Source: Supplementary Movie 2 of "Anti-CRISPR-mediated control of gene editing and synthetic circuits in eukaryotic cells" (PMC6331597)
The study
The authors test phage-derived anti-CRISPR (Acr) proteins in eukaryotic cells, including in small gene circuits built around VPR-dCas9, a Cas9 that cannot cut DNA, fused to a gene-activating domain. With a guide RNA it is directed to the promoter of a GFP reporter.

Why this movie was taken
It is one of three circuit conditions filmed live. Here human reporter cells (HEK293T, as far as the text indicates) carry a stably integrated plasmid with the guide RNA and constitutively expressed AcrIIA4. They were transiently transfected with VPR-dCas9 plasmid and placed on the microscope immediately. Green is the GFP reporter. Red is mCherry, which appears to be co-expressed with the Acr. Blue is BFP, probably marking the transfected plasmid, but the text does not say so. Grey appears to be transmitted light. Single panel; printed clock 0 to 72 h, 145 frames, so about 0.5 h per frame. Scale bar 100 µm.

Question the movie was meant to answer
How does GFP reporter signal behave over time in individual cells of this condition after transfection?

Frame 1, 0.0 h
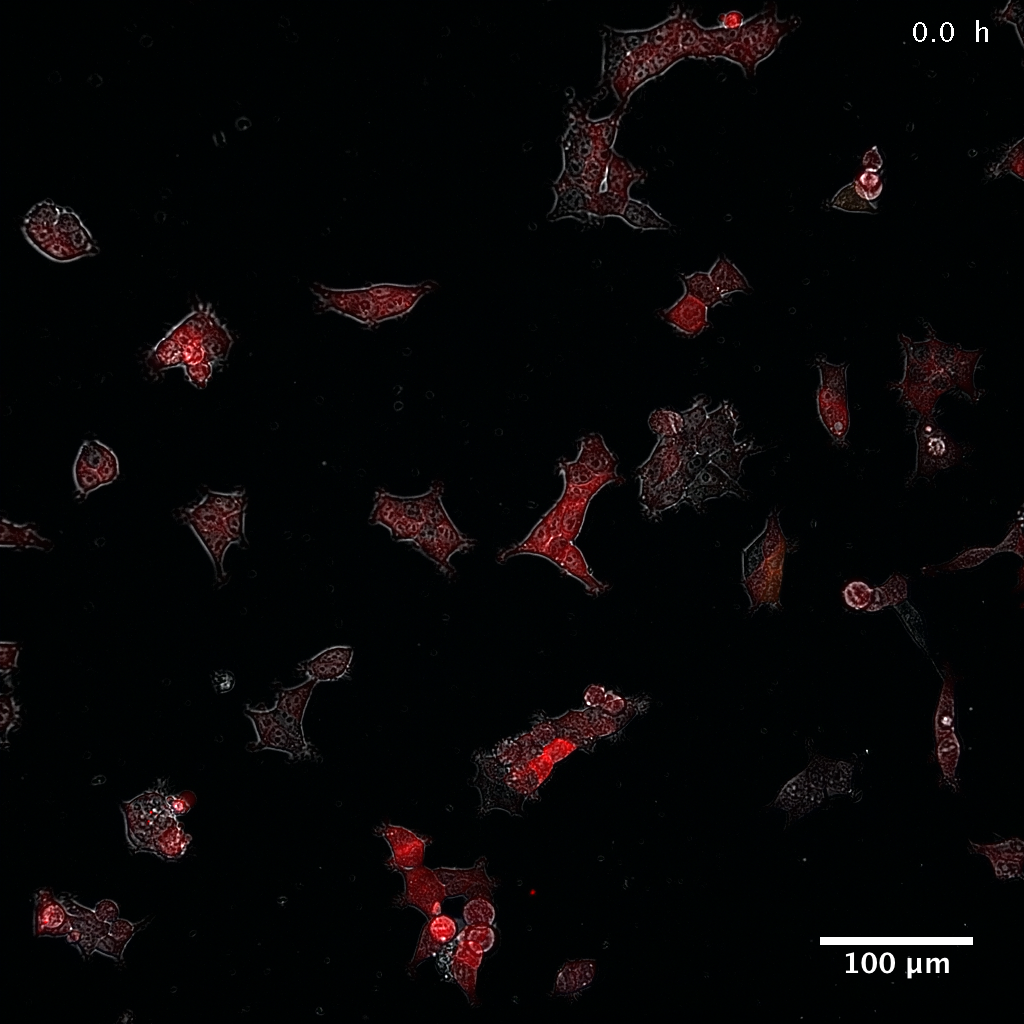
These human reporter cells already hold the inhibitor and the guide RNA, and now await the activator. Normally, VPR-dCas9 loads the guide, recognises its PAM and target in the reporter promoter, and VPR recruits the transcription machinery to make GFP. AcrIIA4, as known from structural work, mimics DNA and occupies the PAM-binding surface of guide-loaded Cas9, so the complex cannot dock on the promoter. The newly delivered plasmid must first enter the nucleus and be transcribed and translated, so each cell becomes a titration between rising VPR-dCas9 and standing AcrIIA4. The experiment asks whether GFP stays off, leaks or escapes where activator outnumbers inhibitor.

At 0 h the cells sit attached in small, sparse islands with spiky edges, and a few are rounded, either dividing or unhealthy. mCherry is present in most cells, as expected for a stably integrated cassette, but its level varies widely even between neighbours; if it tracks AcrIIA4, inhibitory capacity differs too. BFP is not visible, consistent with transfected genes not yet being expressed. GFP is essentially absent, except for a faint mixed signal in one or two cells, probably basal promoter leak or autofluorescence, since VPR-dCas9 has hardly had time to accumulate.

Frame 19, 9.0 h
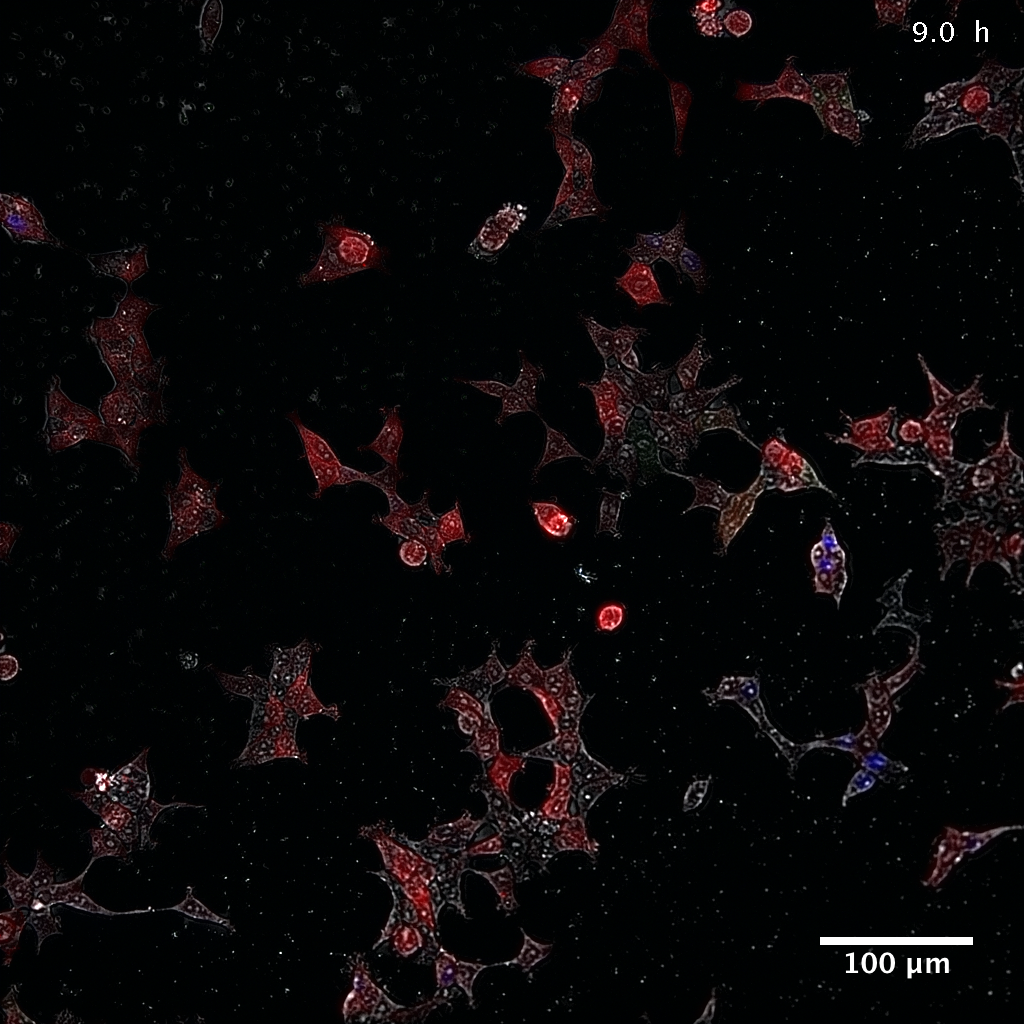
The transfected DNA has begun to be expressed in a minority of cells, while the reporter shows no clear response. BFP is first evident at about 5 h, in three cells by 5.5 h, and by 9 h it marks seven to ten. It fills nucleus-shaped patches rather than whole cells, so the marker is probably nuclear, as a protein made with dCas9 could be. That lag fits plasmid reaching the nucleus, then transcription, translation and fluorophore maturation; nuclear envelope breakdown at mitosis probably helps entry. If BFP reports the plasmid, these cells should also be starting to make VPR-dCas9.

BFP-positive cells show no obvious GFP, but activation needs further steps, and even the inhibitor-free companion condition has barely one GFP-positive cell by 9 h, so AcrIIA4 blockade cannot yet be separated from simple delay. The faint mixed-signal cell beside the central island persists, and a few BFP-negative cells glow weakly, favouring promoter leak or autofluorescence.

The population remains active: islands spread and merge. One strongly mCherry-positive cell left its cluster, rounded beside another island from about 5 h, and two such cells are spread there by 7.5 h, probably daughters inheriting the inhibitor.

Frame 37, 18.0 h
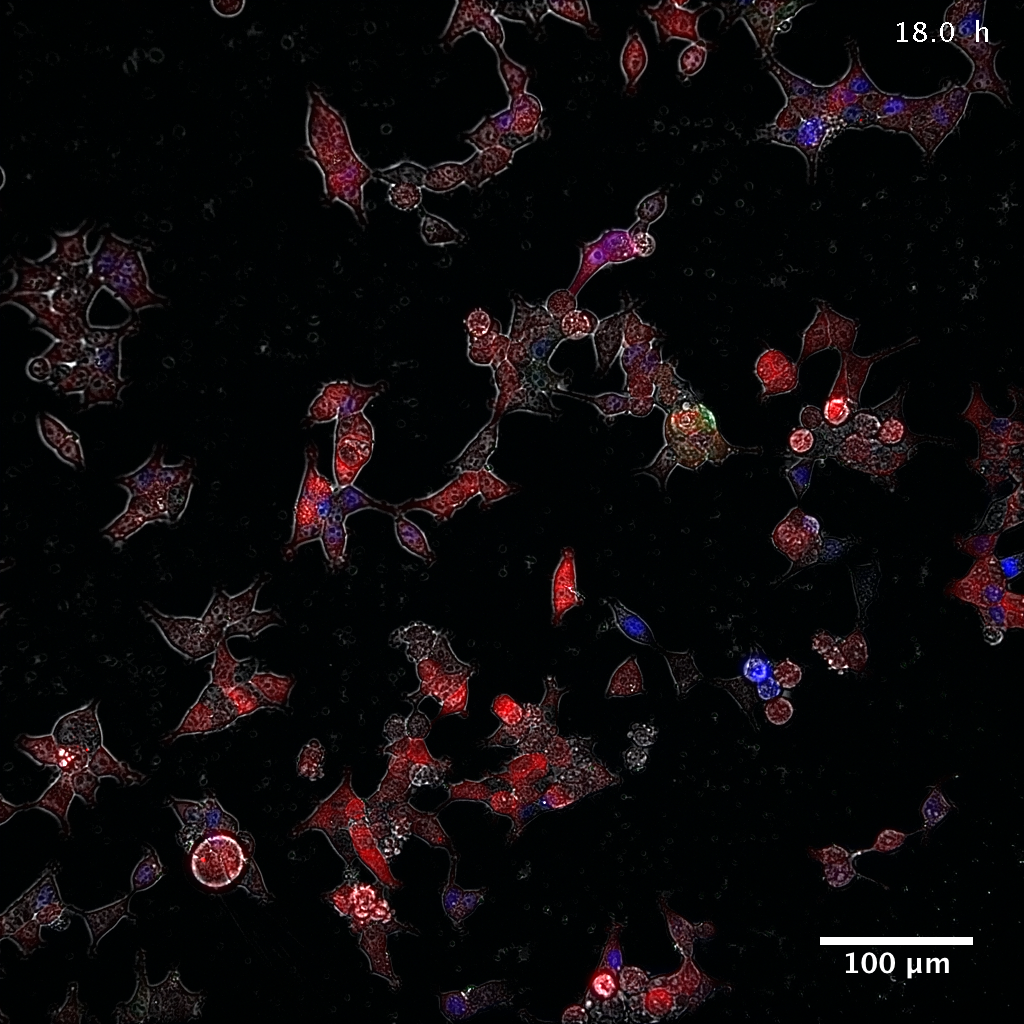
Delivered genes are now widely expressed, yet the reporter remains almost silent. BFP-positive cells increase from roughly ten to several dozen, and many brighten, especially after about 13.5 h, as late-expressing cells join and protein accumulates. If BFP tracks VPR-dCas9, activator is rising too, but even its brightest cells show no clear GFP, including neighbours with little visible mCherry. Slow activation explains this poorly: in the paper's inhibitor-free companion condition, GFP is visible by 7 to 8 h, intense in a few cells by 12 h and present in about twenty patches by 18 h. So AcrIIA4 is probably already blocking promoter docking, apparently even where its mCherry marker is weak.

The exception lies beside the central island. The mixed-signal cell there hardly changes, but from about 10.5 h a separate, mCherry-poor cell pressed against an mCherry-rich pair gains clear GFP without conspicuous BFP. Leaky transcription or escape driven by little activator remain possible.

Some cells are also under stress. A swollen, rounded cell persists from 12 h, too long for ordinary mitosis, while blebbed clusters by 18 h suggest death, perhaps from transfection or imaging.

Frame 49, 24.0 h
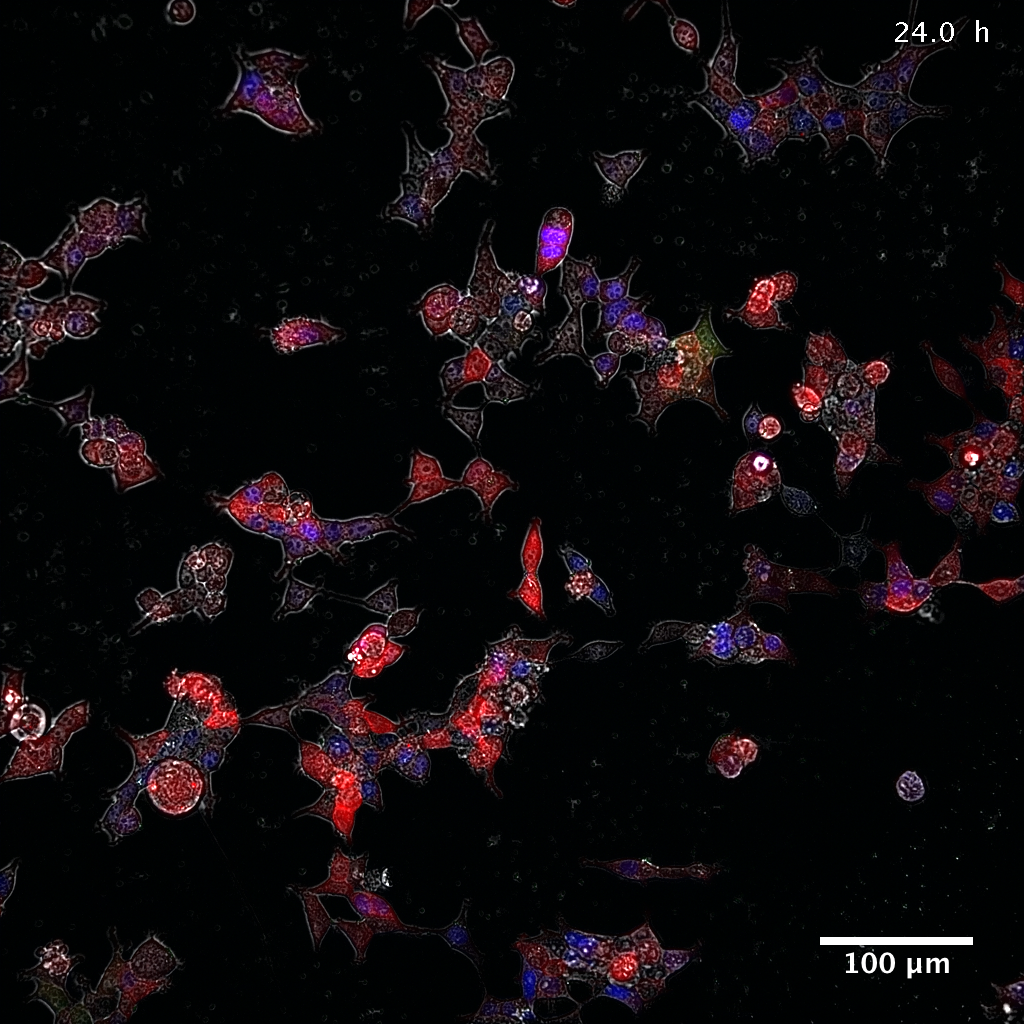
AcrIIA4 now looks like a working block rather than one masked by a slow start. Delivered-gene expression keeps spreading, with BFP now in most islands, including the lower central one that had little at 18 h, yet these cells show no clear GFP. The elongated BFP- and mCherry-rich cell above the central island brightens strongly in BFP from about 20 h and stays GFP-dark. By the same 24 h, the paper's inhibitor-free companion condition has nearly fifty strongly GFP-positive patches, so delay alone is not a credible explanation, even allowing for some difference between fields and imaging settings.

The GFP-positive cell beside the central island is clearest at 19 to 21 h, when it spreads out, then fades to a faint edge among mCherry-rich neighbours by 24 h; the group briefly contains a rounded cell around 22 h. Weak output that does not build favours leaky transcription, or slight escape, over growing activation.

The swollen cell remains intact and mCherry-positive while neighbours gather around it, suggesting abnormal division or stress rather than prompt lysis. Several dim cells nearby round up around 23 h; division and retraction cannot be distinguished.

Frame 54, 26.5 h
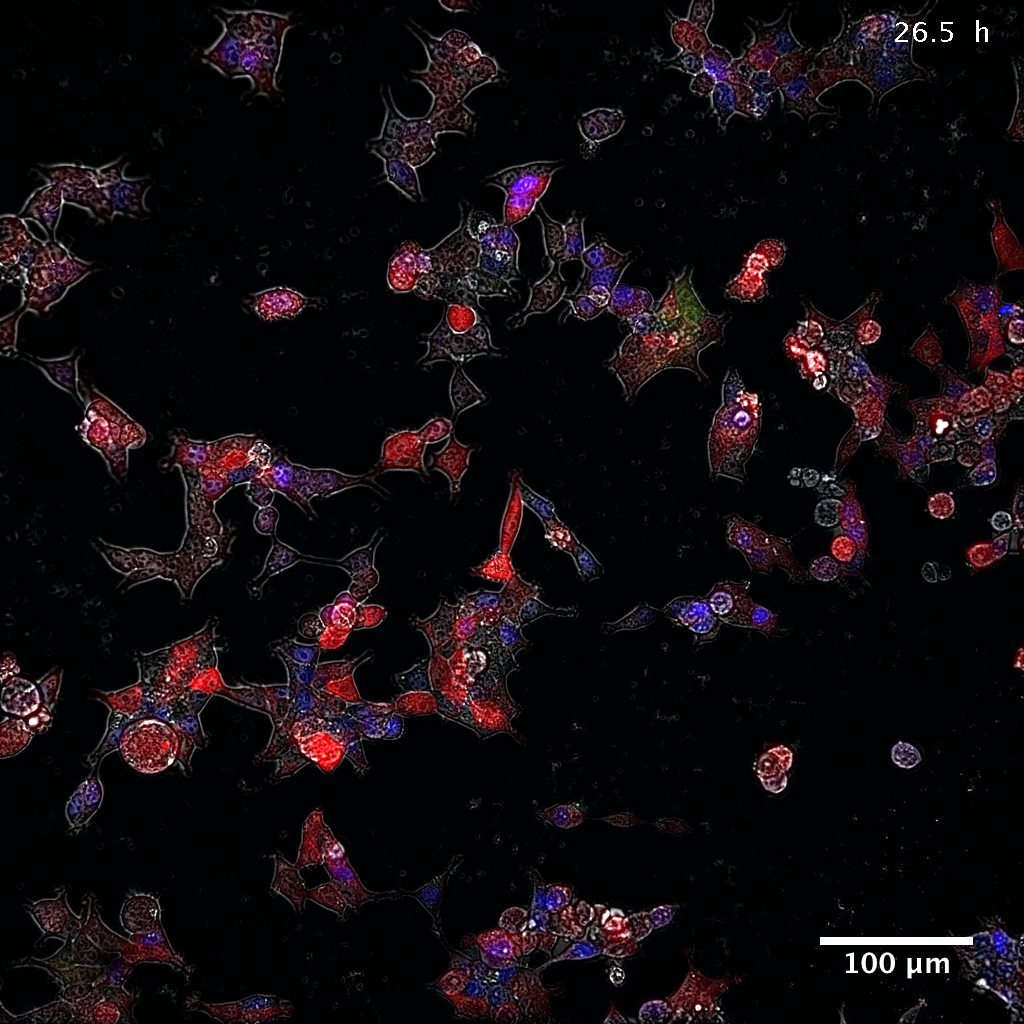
AcrIIA4 still appears to hold the reporter off, and the few weak GFP cells hint at how silence might fail. BFP-rich cells, including the brightest one above the central island, which spreads from a compact to an angular shape, show no clear GFP. In the group beside that island, GFP is now clearest in a spread cell with little visible mCherry, while its mCherry-positive neighbours show less. A second faint GFP patch persists in the lower-left island, also where mCherry is weak. Low AcrIIA4 could permit escape, but without conspicuous BFP, promoter leak remains equally possible.

Adhesion and motility continue. The dim, rounded island below the left-central cluster joins it by 24.5 h, then spreads into a chain. A strongly mCherry-positive cell reaches toward the small island below from about 25 h, then retracts into a compact body by 26.5 h. Several cells toward the right edge round up; mitosis and detachment remain indistinguishable. The swollen cell stays intact.

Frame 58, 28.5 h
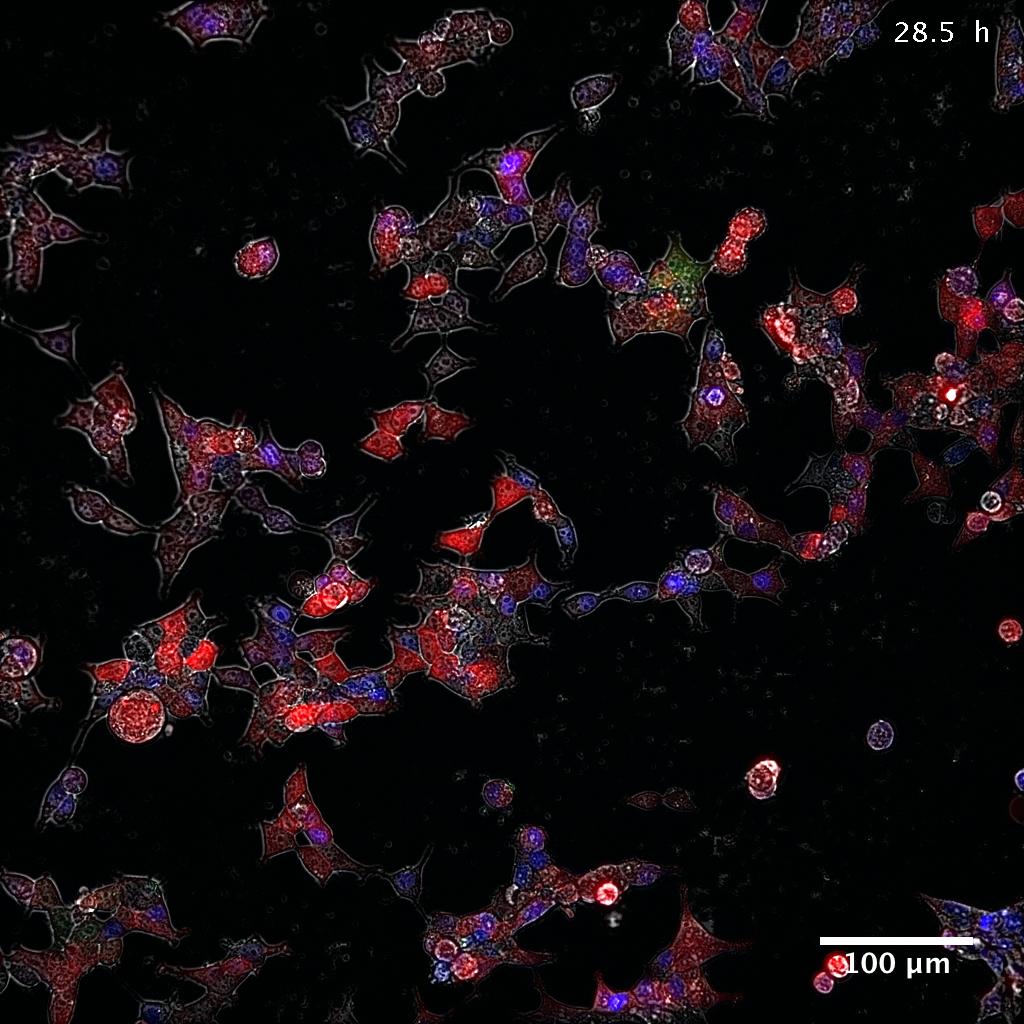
AcrIIA4 still appears to keep the reporter silent while the cells go on growing. BFP-rich cells, including the brightest above the central island, show no clear GFP. The weak GFP beside that island and in the lower-left island persists; its slight changes in clarity are no larger than frame-to-frame variation, so there is no evidence that escape is building.

The clearest new event is probably a mitosis. At the free end of the left-central cluster, a weakly BFP-positive cell draws in around 27 h, is spherical at 27.5 to 28 h, and is two-lobed by 28.5 h, consistent with rounding and then cytokinesis. Division splits the existing AcrIIA4 and activator between daughters; the stable cassette can replenish inhibitor, whereas transient plasmid usually dilutes.

Several rounded cells near the right-hand chain flatten and rejoin it from about 27.5 h, favouring mitosis or temporary detachment over death. Two strongly mCherry-positive cells above the lower central island pull apart, while the swollen cell remains intact.

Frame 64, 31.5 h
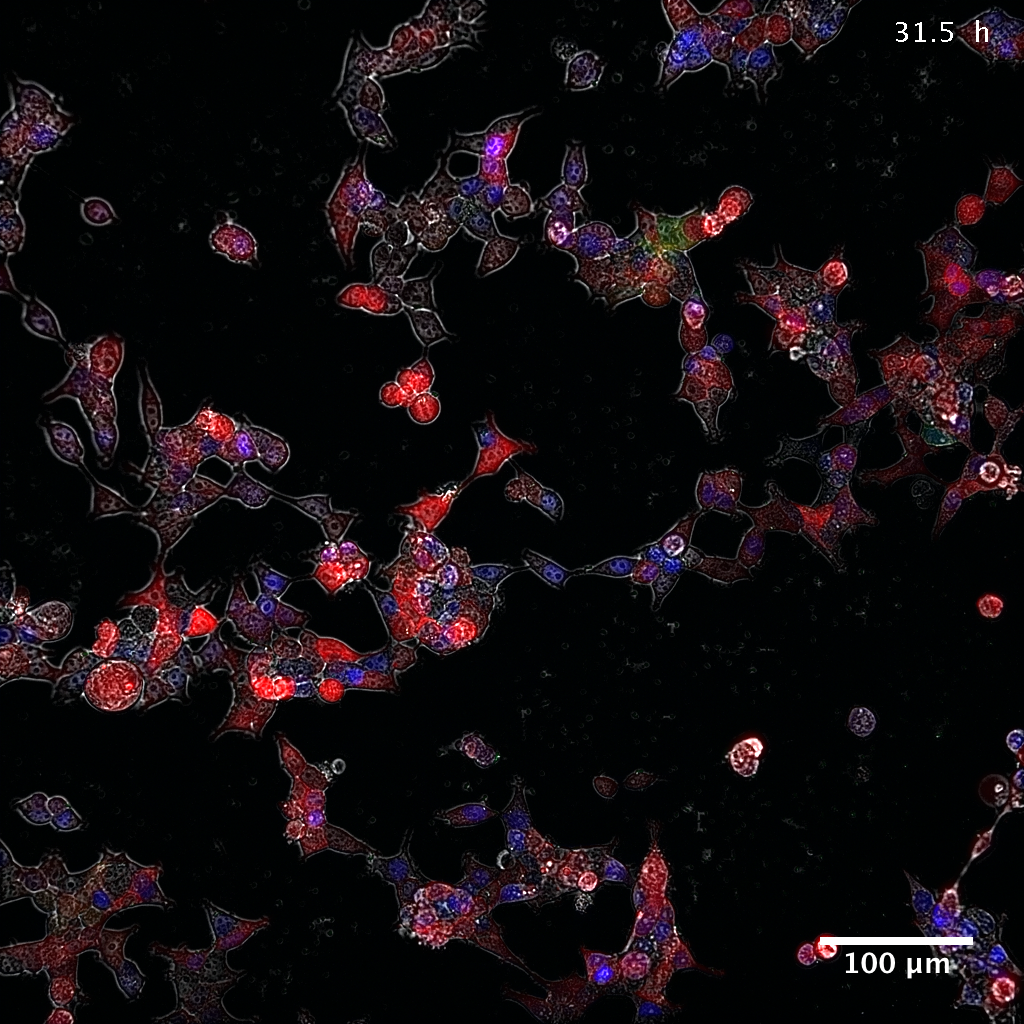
AcrIIA4 is still holding nearly all these cells off, but true escape appears to have begun in one. In the right-hand cluster, a cell with BFP since about 27 to 28 h and very little visible mCherry shows a first trace of GFP at about 29.5 h. Its GFP rises in every frame and is several-fold stronger by 31.5 h, so this is a ramp and not a flicker. If BFP marks the plasmid, VPR-dCas9 may be outnumbering inhibitor there; GFP following visible BFP by about two hours fits transcription, translation and maturation once docking is free. The brightest BFP cell above the central island remains GFP-dark. GFP beside that island persists in a narrower cell without strengthening, and the lower-left patch is fainter, so the older weak expressors are not ramping up.

The probable mitotic cell settles and spreads back onto the left-central cluster from about 29.5 h, which fits completed division, although two daughters are not cleanly resolved. Below the upper-central group, two strongly mCherry-positive cells round up by 30 h and their neighbour draws in by 31.5 h; this could be division or retraction. Islands keep joining: a strongly mCherry-positive cell attaches to the lower central island around 29.5 h. The swollen cell remains intact.

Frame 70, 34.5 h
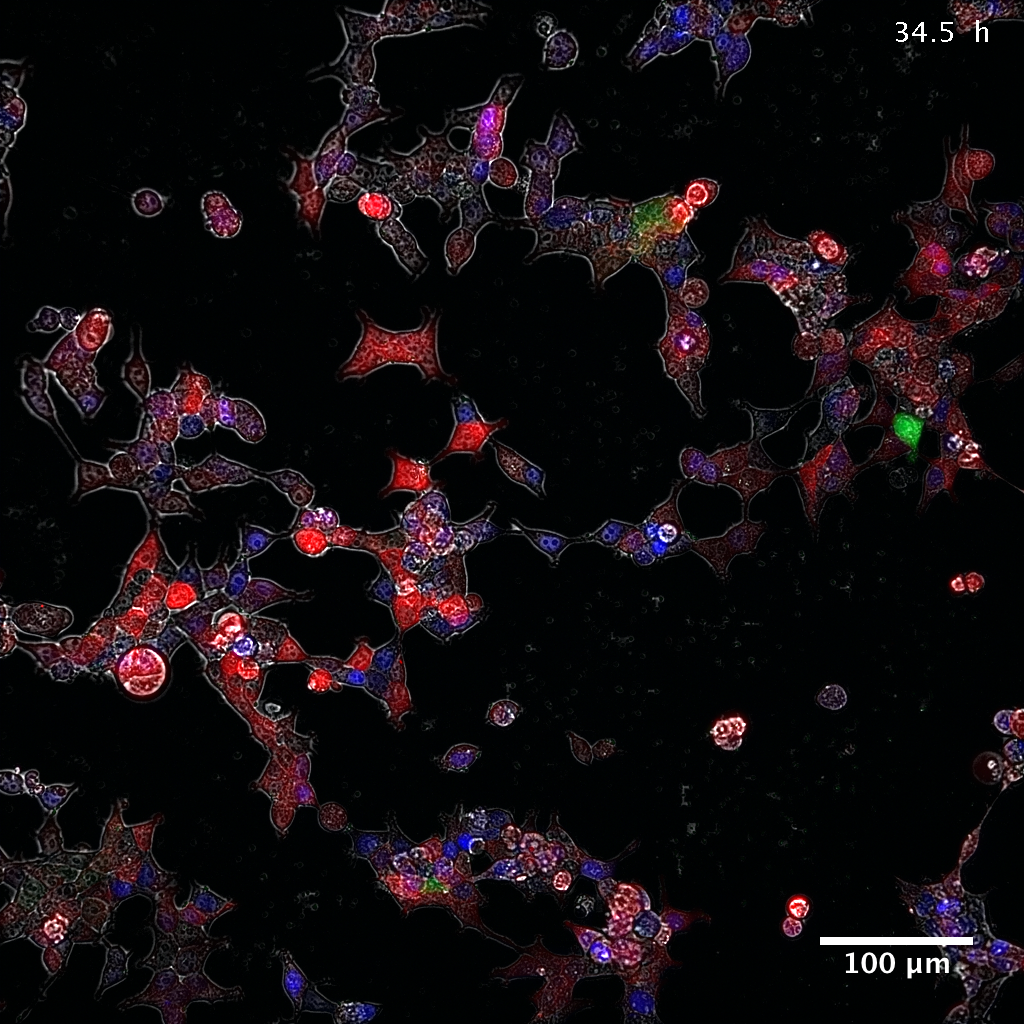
Activator has probably begun to outrun AcrIIA4 in a few cells. The cell in the right-hand cluster brightens steadily, most steeply from 33 h, and is now by far the strongest GFP cell, so this is real reporter induction. Its early BFP and scant mCherry suggest titration: once inhibitor is saturated, surplus VPR-dCas9 can dock, and stable GFP accumulates. Silencing or loss of the AcrIIA4 cassette could produce the same escape. A second, weaker GFP cell emerges in the lower central island from about 33 h, while the older group beside the central island stays weak. The mCherry- and BFP-rich cell above that island remains GFP-dark, so the activator-to-inhibitor balance probably matters more than plasmid dose.

Below the upper-central group, several strongly mCherry-positive cells, still separate at 31 to 31.5 h, pack together by 32.5 h and then spread as one mass whose internal boundaries are hidden; this is best read as cells adhering closely. The swollen cell becomes sharply spherical from 32.5 h and shows a central line by 34.5 h, perhaps delayed mitosis.

